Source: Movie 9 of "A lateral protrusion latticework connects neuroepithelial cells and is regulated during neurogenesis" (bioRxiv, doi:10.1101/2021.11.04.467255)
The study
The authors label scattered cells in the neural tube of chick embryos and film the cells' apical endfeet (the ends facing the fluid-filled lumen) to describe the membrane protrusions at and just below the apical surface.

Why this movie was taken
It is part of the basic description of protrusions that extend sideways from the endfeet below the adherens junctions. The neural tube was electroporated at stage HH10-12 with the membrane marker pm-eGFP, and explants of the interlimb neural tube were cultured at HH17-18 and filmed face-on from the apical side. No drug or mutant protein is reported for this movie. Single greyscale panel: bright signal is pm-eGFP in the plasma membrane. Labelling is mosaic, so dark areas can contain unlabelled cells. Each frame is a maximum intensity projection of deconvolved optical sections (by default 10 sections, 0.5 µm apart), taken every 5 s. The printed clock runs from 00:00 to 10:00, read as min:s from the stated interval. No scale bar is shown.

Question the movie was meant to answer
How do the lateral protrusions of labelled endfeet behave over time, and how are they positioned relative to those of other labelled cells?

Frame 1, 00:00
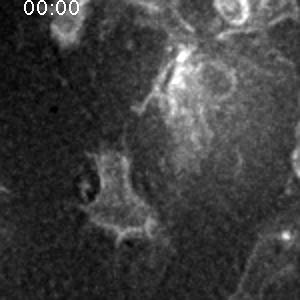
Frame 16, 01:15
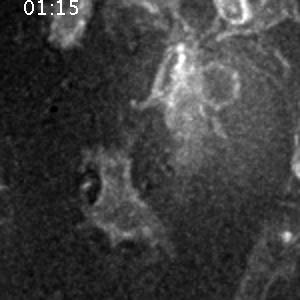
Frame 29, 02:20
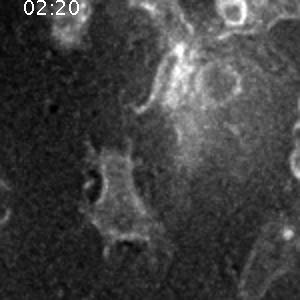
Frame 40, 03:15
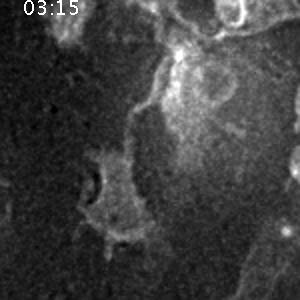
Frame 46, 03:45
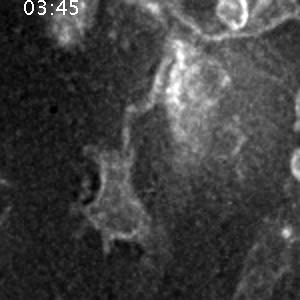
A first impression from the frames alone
One site in the gap serves as tip position, bend and final break point. Seen: the bright process ends near this place at 00:00, turns sharply there once linked (03:15-04:20), bends there again from 08:50 and ends there after the break at 10:00; the dim lower strand begins just beyond it. The end of the contact therefore resembles its beginning run backwards. Inference: an unlabelled cell vertex or local adhesion may anchor the bright tip, with the more transient lower thread docking to it.

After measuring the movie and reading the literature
Cell arm ends and bends near one spot
In the one link measured (1 of 1, a single ten-minute movie of chick neural tube), a cell's thin arm starts, bends and finally parts in roughly the same area, but not at exactly one point, and the movie cannot tell whether anything holds it there.

Neuroepithelial cells send thin arms sideways beneath their junctions. In this movie one arm waits in the gap, joins a faint process of the lower cell, and parts from it by ten minutes. The first reader proposed that one place serves as starting tip, bend and breaking point, perhaps because something anchors the arm.

The needed test cannot be made: no junction, adhesion or second colour is present. I measured one link in one movie, so nothing here extends to lateral protrusions in general.

What is seen is roughly, not exactly, what was described. For 33 frames the tip stays within about 3 px of one place. After linking, the arm turns by 31-33° near it. The final stub ends 10 px from the mean start and 7 px from the last tip before linking; a random break would land as near 28-38% of the time. The bend relaxes to 17-21° mid-link, and its late return is shallow and scattered.

A further check cut both ways. Continuous brightness runs more than 10 px beyond the start in 81 of 84 linked frames at a low threshold but only 26 of 84 at a high one, and one colour cannot say whose membrane it is. In 15 of 15 frames 51-65 the searched part of the link is dimmest near the starting site, as if two processes met there. That favours the reader. Yet this dim seam lies 11-17 px further along in frames 45-49 and has moved again by frames 71-80, so it is not fixed.

My preferred explanation is curved geometry with processes that lengthen and shorten beside an unlabelled cell, at about 45%. By eye, a dark profile lies beside the link, links in Movie 8 surround a similar one, and Movie 10 shows an arm following a labelled neighbour. But in the movie studied the dark area has no measured lower edge, and the brightness step does not follow the link in its upper rows. The neighbour is therefore inferred. Local hold, chance and projection remain open. The Movie 8 resemblance is visual; its automatic trace failed.

The source paper reports following of neighbours' curvature, tip-to-tip meeting, extension along each other and retraction, and draws arms meeting around an intervening cell. A mouse study suggests bending against neighbours. Only the position comparison in a single link is left as new. Two-colour labelling with a junction marker over many links would decide it.

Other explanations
(1) Local hold at a vertex or adhesion, with the lower thread docking (the reader's), about 25%. For: pre-link tip SD about 3 px; early bend; seam at path 22-28 in 15/15 frames 51-65. Against: seam at 35-39 in frames 45-49 and near 39 in 71-80; final stub 7-10 px away; bend relaxes. No marker, so untested.
(2) Chance return, about 15%. For: a random break lands as close 28-38% of the time; n=1. Against: Movie 8 resemblance, by eye only.
(3) Depth and projection, about 5%: a height change may look like a bend, and the distal part may leave the imaged slab, so the break is loss of signal. Cannot be tested without the stack.
About 10% is left for mixtures or causes not considered.

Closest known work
PMC8995095 (opened, passages; published version of the source) is nearest: it reports following of neighbours' curvature, tip-to-tip meeting, extension along each other and retraction. Left as new: only the comparison of tip, bend, seam and break positions in 1 link.
PMC11789279 (opened, passages): mouse spinal cord protrusions extend, retract and are suggested to bend when obstructed by neighbours; no repeated-site measurement.
PMC4167701 (opened, passages): filopodial shaft adhesions in cultured fibroblasts; analogue for a local hold only.
PMC8131103 (not opened, abstract opening in search): trans-binding stabilises Drosophila cytonemes.

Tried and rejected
Drift or splicing as cause. My earlier claim that the upper arm itself grows far past the site: withdrawn to 'continuous brightness extends past', because the count falls from 81/84 to 26/84 with threshold and a seam is present. Brightness step as proof of a pre-existing cell edge: failed in the upper rows, and in rows 135-144 it lies 8-10 px left of the later link. Closed outline of the dark area: not found. Path tracing before linking was unstable; tip tracking during linkage ran into the lower cell. Movie 8 traces unstable. Movie 11 tip SD 1.8 x 3.7 px has no matched scale and a search region limit. Literature searches returned no paper whose title or opening describes a shared site; limited coverage.

